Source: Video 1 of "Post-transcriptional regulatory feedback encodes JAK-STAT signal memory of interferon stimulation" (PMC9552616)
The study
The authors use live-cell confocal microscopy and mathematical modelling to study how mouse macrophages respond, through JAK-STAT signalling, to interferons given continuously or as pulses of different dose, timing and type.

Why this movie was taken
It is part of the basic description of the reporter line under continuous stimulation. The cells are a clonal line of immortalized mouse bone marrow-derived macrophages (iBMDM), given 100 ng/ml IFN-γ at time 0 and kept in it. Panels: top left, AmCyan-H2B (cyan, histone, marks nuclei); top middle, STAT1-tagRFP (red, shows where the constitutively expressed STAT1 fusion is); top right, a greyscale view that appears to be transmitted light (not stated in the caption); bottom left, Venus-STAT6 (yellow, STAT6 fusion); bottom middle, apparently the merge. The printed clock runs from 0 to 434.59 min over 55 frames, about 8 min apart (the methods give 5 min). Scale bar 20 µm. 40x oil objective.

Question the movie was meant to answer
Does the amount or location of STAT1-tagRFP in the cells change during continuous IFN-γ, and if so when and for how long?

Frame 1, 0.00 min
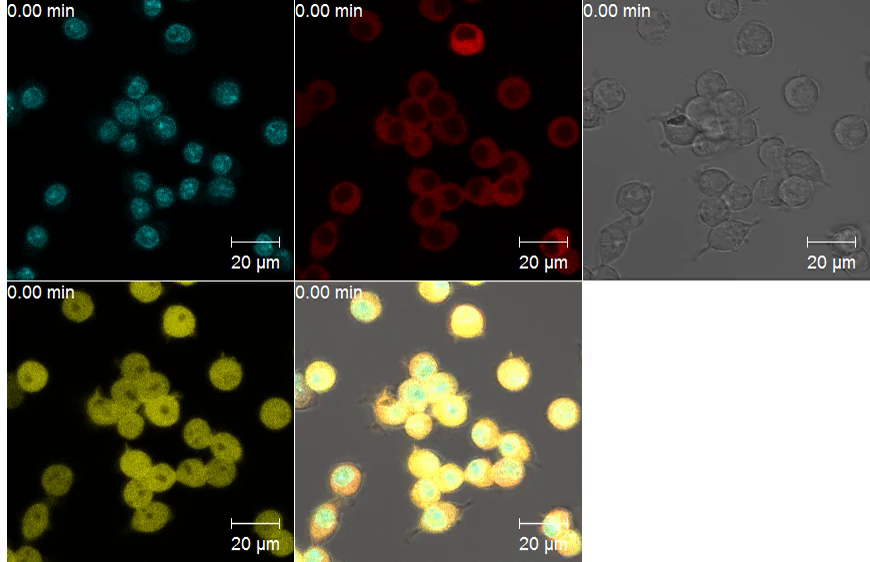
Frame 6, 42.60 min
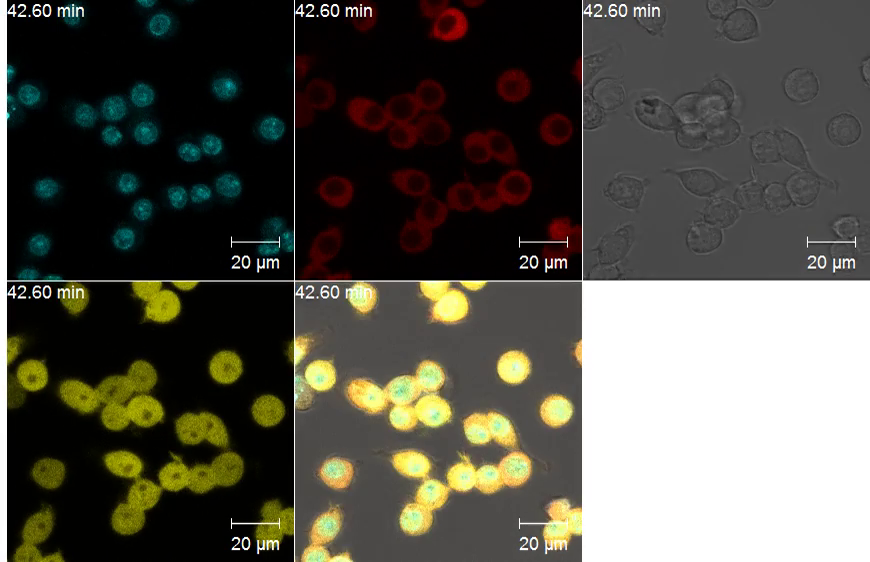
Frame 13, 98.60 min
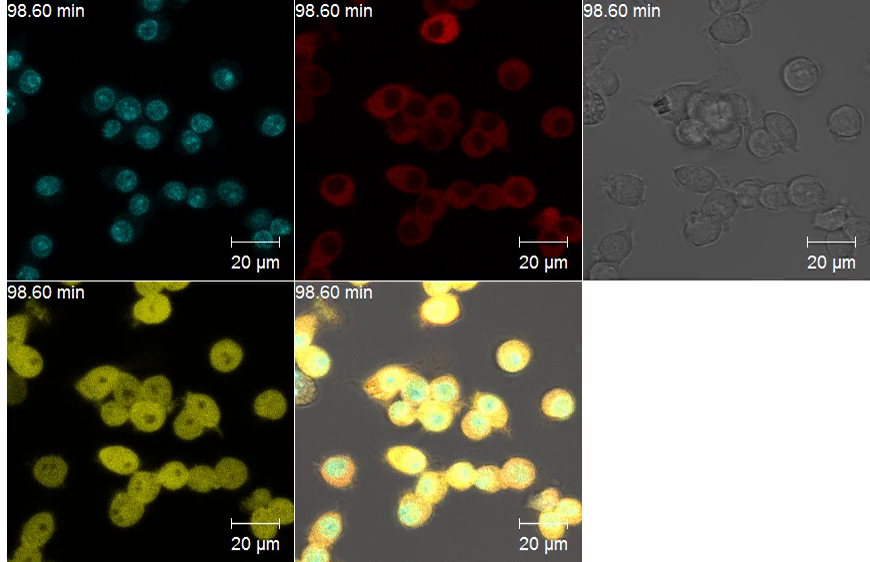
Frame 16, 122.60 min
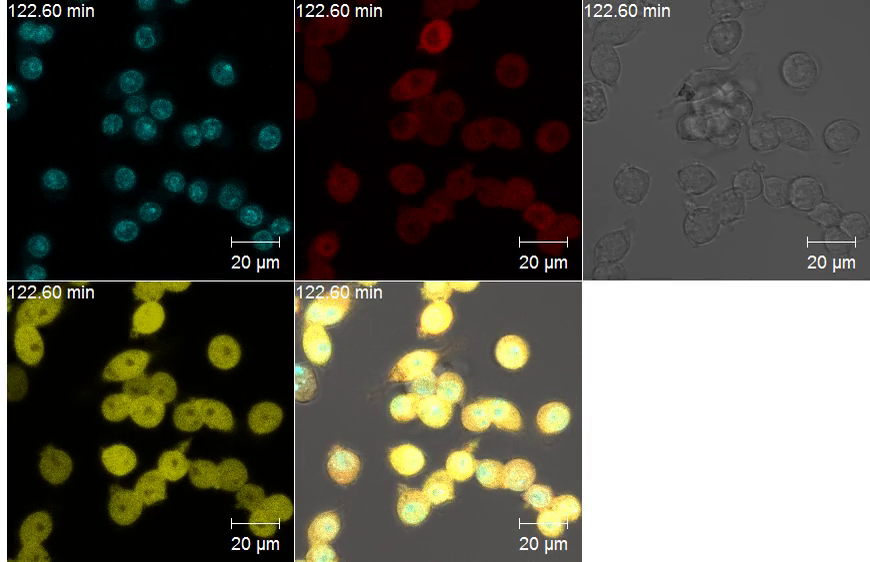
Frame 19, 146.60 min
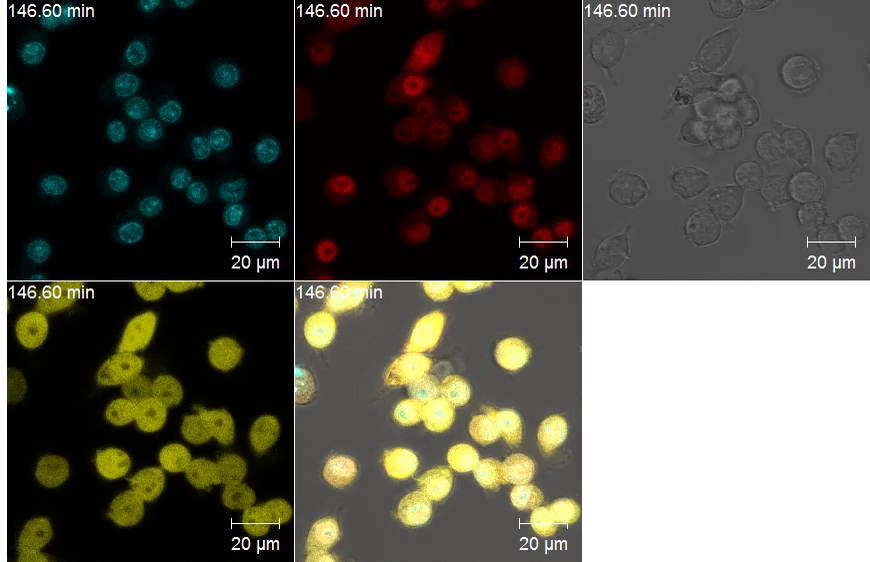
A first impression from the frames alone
Long silent period followed by a fast, near-synchronous STAT1 entry. Seen: STAT1-tagRFP stays in a cytoplasmic ring around a darker nucleus to 106.6 min. It evens out by about 115-123 min, and nearly all cells have bright nuclei by 139-147 min. Cells that do not touch take part, so contact relay is not required. Established: IFN-γ-driven STAT1 import is usually visible within tens of minutes. Inference: the gate is either shared (late ligand arrival, perhaps at the irregular 32-42.6 min step where transmitted light drops, or cool or recovering cells) or internal, such as an abundant unphosphorylated fusion pool that must pass a threshold before net import shows. Even ligand arrival at 42.6 min leaves about 70 min of lag. The delay is clear on the printed clock, but its cause is not.

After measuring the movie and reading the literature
Late STAT1 entry, probably a clock-zero problem
In this one movie the signalling protein STAT1 stays out of the nucleus until about 105-120 minutes on the printed clock and then enters 24 of 25 tracked cells, but the paper's own plot shows entry about 17 minutes after interferon, so the wait probably, though this is untested, means the interferon reached these cells well after the clock started.

What is seen. Macrophages given interferon-gamma normally move STAT1 into the nucleus within tens of minutes. On this movie's clock they do not. The nucleus/cytoplasm ratio of STAT1-tagRFP stays near or below one through 98.6 min, lifts at 106.6-114.6 min and exceeds one in 16 of 16 measured nuclei at 130.6 min. Half of the rise is reached at about 136 min. Of 25 tracked cells, 24 cross a ratio of 1.25, median 118 min; all 17 with a clean baseline do so at about 98-128 min. STAT6 and histone, measured with the same masks, do not step, so focus and display are unlikely causes. The baseline is noisy: at 32 min 53% of 17 nuclei briefly exceed one. No spatial trend is found. The observation stands for this one field.

What is not tested. The cause. Nobody can tell from these files when interferon arrived, and there is no second movie. The legend says 0 min, which speaks against a clock problem. Yet the paper's plot of this condition, from 224 cells, shows about 30 min of baseline and then a rise about 17 min after interferon, and wild-type cells are phosphorylated at 10 min. The stamped pictures in Figure 1A are still cytoplasmic at 60 min in all three protocols, although the plotted mean is near plateau by then. Stamps and plot seem not to share a zero.

Two timings are possible. The only sign of handling is the 32-42.6 min step: longer interval, less transmitted light, the largest shift among 29 steps measured. Addition then would leave 70-80 min of silence, requiring slow delivery, which I could not measure. Figure 1C looks two-humped, and 7 of 9 tracked cells peak about 110-150 min after the pause, matching its late group. Alternatively addition was unmarked near 85-105 min: a pure shift of the plotted mean fits best at 94 min, but modestly, and a free stretch gives 116 min, after the rise has begun. Nothing in the images marks that moment.

An internal gate is less likely. Brighter cells cross later over 24 tracks (rho 0.49), but in the 17 clean tracks this falls to about 0.29. HeLa cells with STAT1-YFP show the same kind of dependence with a lag of only about 20 min, and that is the nearest known result.

Verdict: the delay on the printed clock is real. That it reflects late interferon arrival is inferred, at about 80%; a cell-intrinsic lag keeps about 12%. Acquisition records or a repeat with a tracer would decide.

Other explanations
1. A true cell-intrinsic lag of 70-100 min, e.g. a large unphosphorylated fusion pool (about 12%). For: brighter cells cross later over 24 tracks (rho 0.49), and published precedent (PMC3220678; PMC8974011). Against: that correlation falls to about 0.29 in the 17 clean tracks; dim and bright clean cells all cross within 98-128 min; the same clonal line enters at about 17 min on average in Fig 1B; wild-type iBMDM have pSTAT1 at 10 min (Fig 5C; native protein, not the fusion). Direct test not possible here.
2. Cool or recovering cells on the stage (about 6%). For: slow early transmitted-light drift. Against: nothing measured; later divisions show viable cells. Temperature is not recorded, so untested.
3. Imaging artefact such as focus, bleaching or display gain (about 2%). Against: STAT6 and H2B do not step with it.
4. Contact relay: not supported; at least one clearly isolated cell responds with the others and there is no x or y trend.

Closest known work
Nearest: PMC3220678 (passages opened), STAT1-YFP in living HeLa cells with IFN-gamma. Same: a lag (about 20 min), then acceleration from about 20 to 70-100 min; higher expression goes with longer time to maximum speed (r=0.31). Differs: human line, transient expression, imaging started with a stated treatment, lag much shorter than 100 min. What is left as new: only the length of the delay on this clock, whose zero is doubtful.
PMC8974011 (passages opened): a dimerization-deficient mutant mimicking unphosphorylated STAT1 reduces nuclear accumulation of phospho-STAT1. Same idea as the pool gate; differs: amount, not a long shared delay.
PMC9552616 (source, opened): same line and dose, mean entry about 17 min after IFN in Fig 1B.
PMC5079630 (search abstract only, not opened): STAT2 hinders IFN-gamma-driven STAT1 nuclear entry.

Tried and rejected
Focus, drift or gain as the cause: rejected, STAT6 and H2B do not step. New red protein as the main cause: not supported, in-cell red rises only about 6% over the step. A marked addition at 98-107 min: none convincing; background red fluctuates within a similar range before and after (a check failed on a software error and was rerun as 15; a check returned nothing). A ligand front: no x or y trend over 24 tracks. Free stretch of the Fig 1B curve: better R2 (0.82) but puts zero at 116 min, after the first rise, so it counts against a simple shift. First track analysis: 11 cells, 10 crossing, expression versus crossing rho 0.62, p=0.054, replaced by a check. The expression link weakens to about 0.29 in clean tracks. Fig 1B values and Fig 1C humps were read by eye.

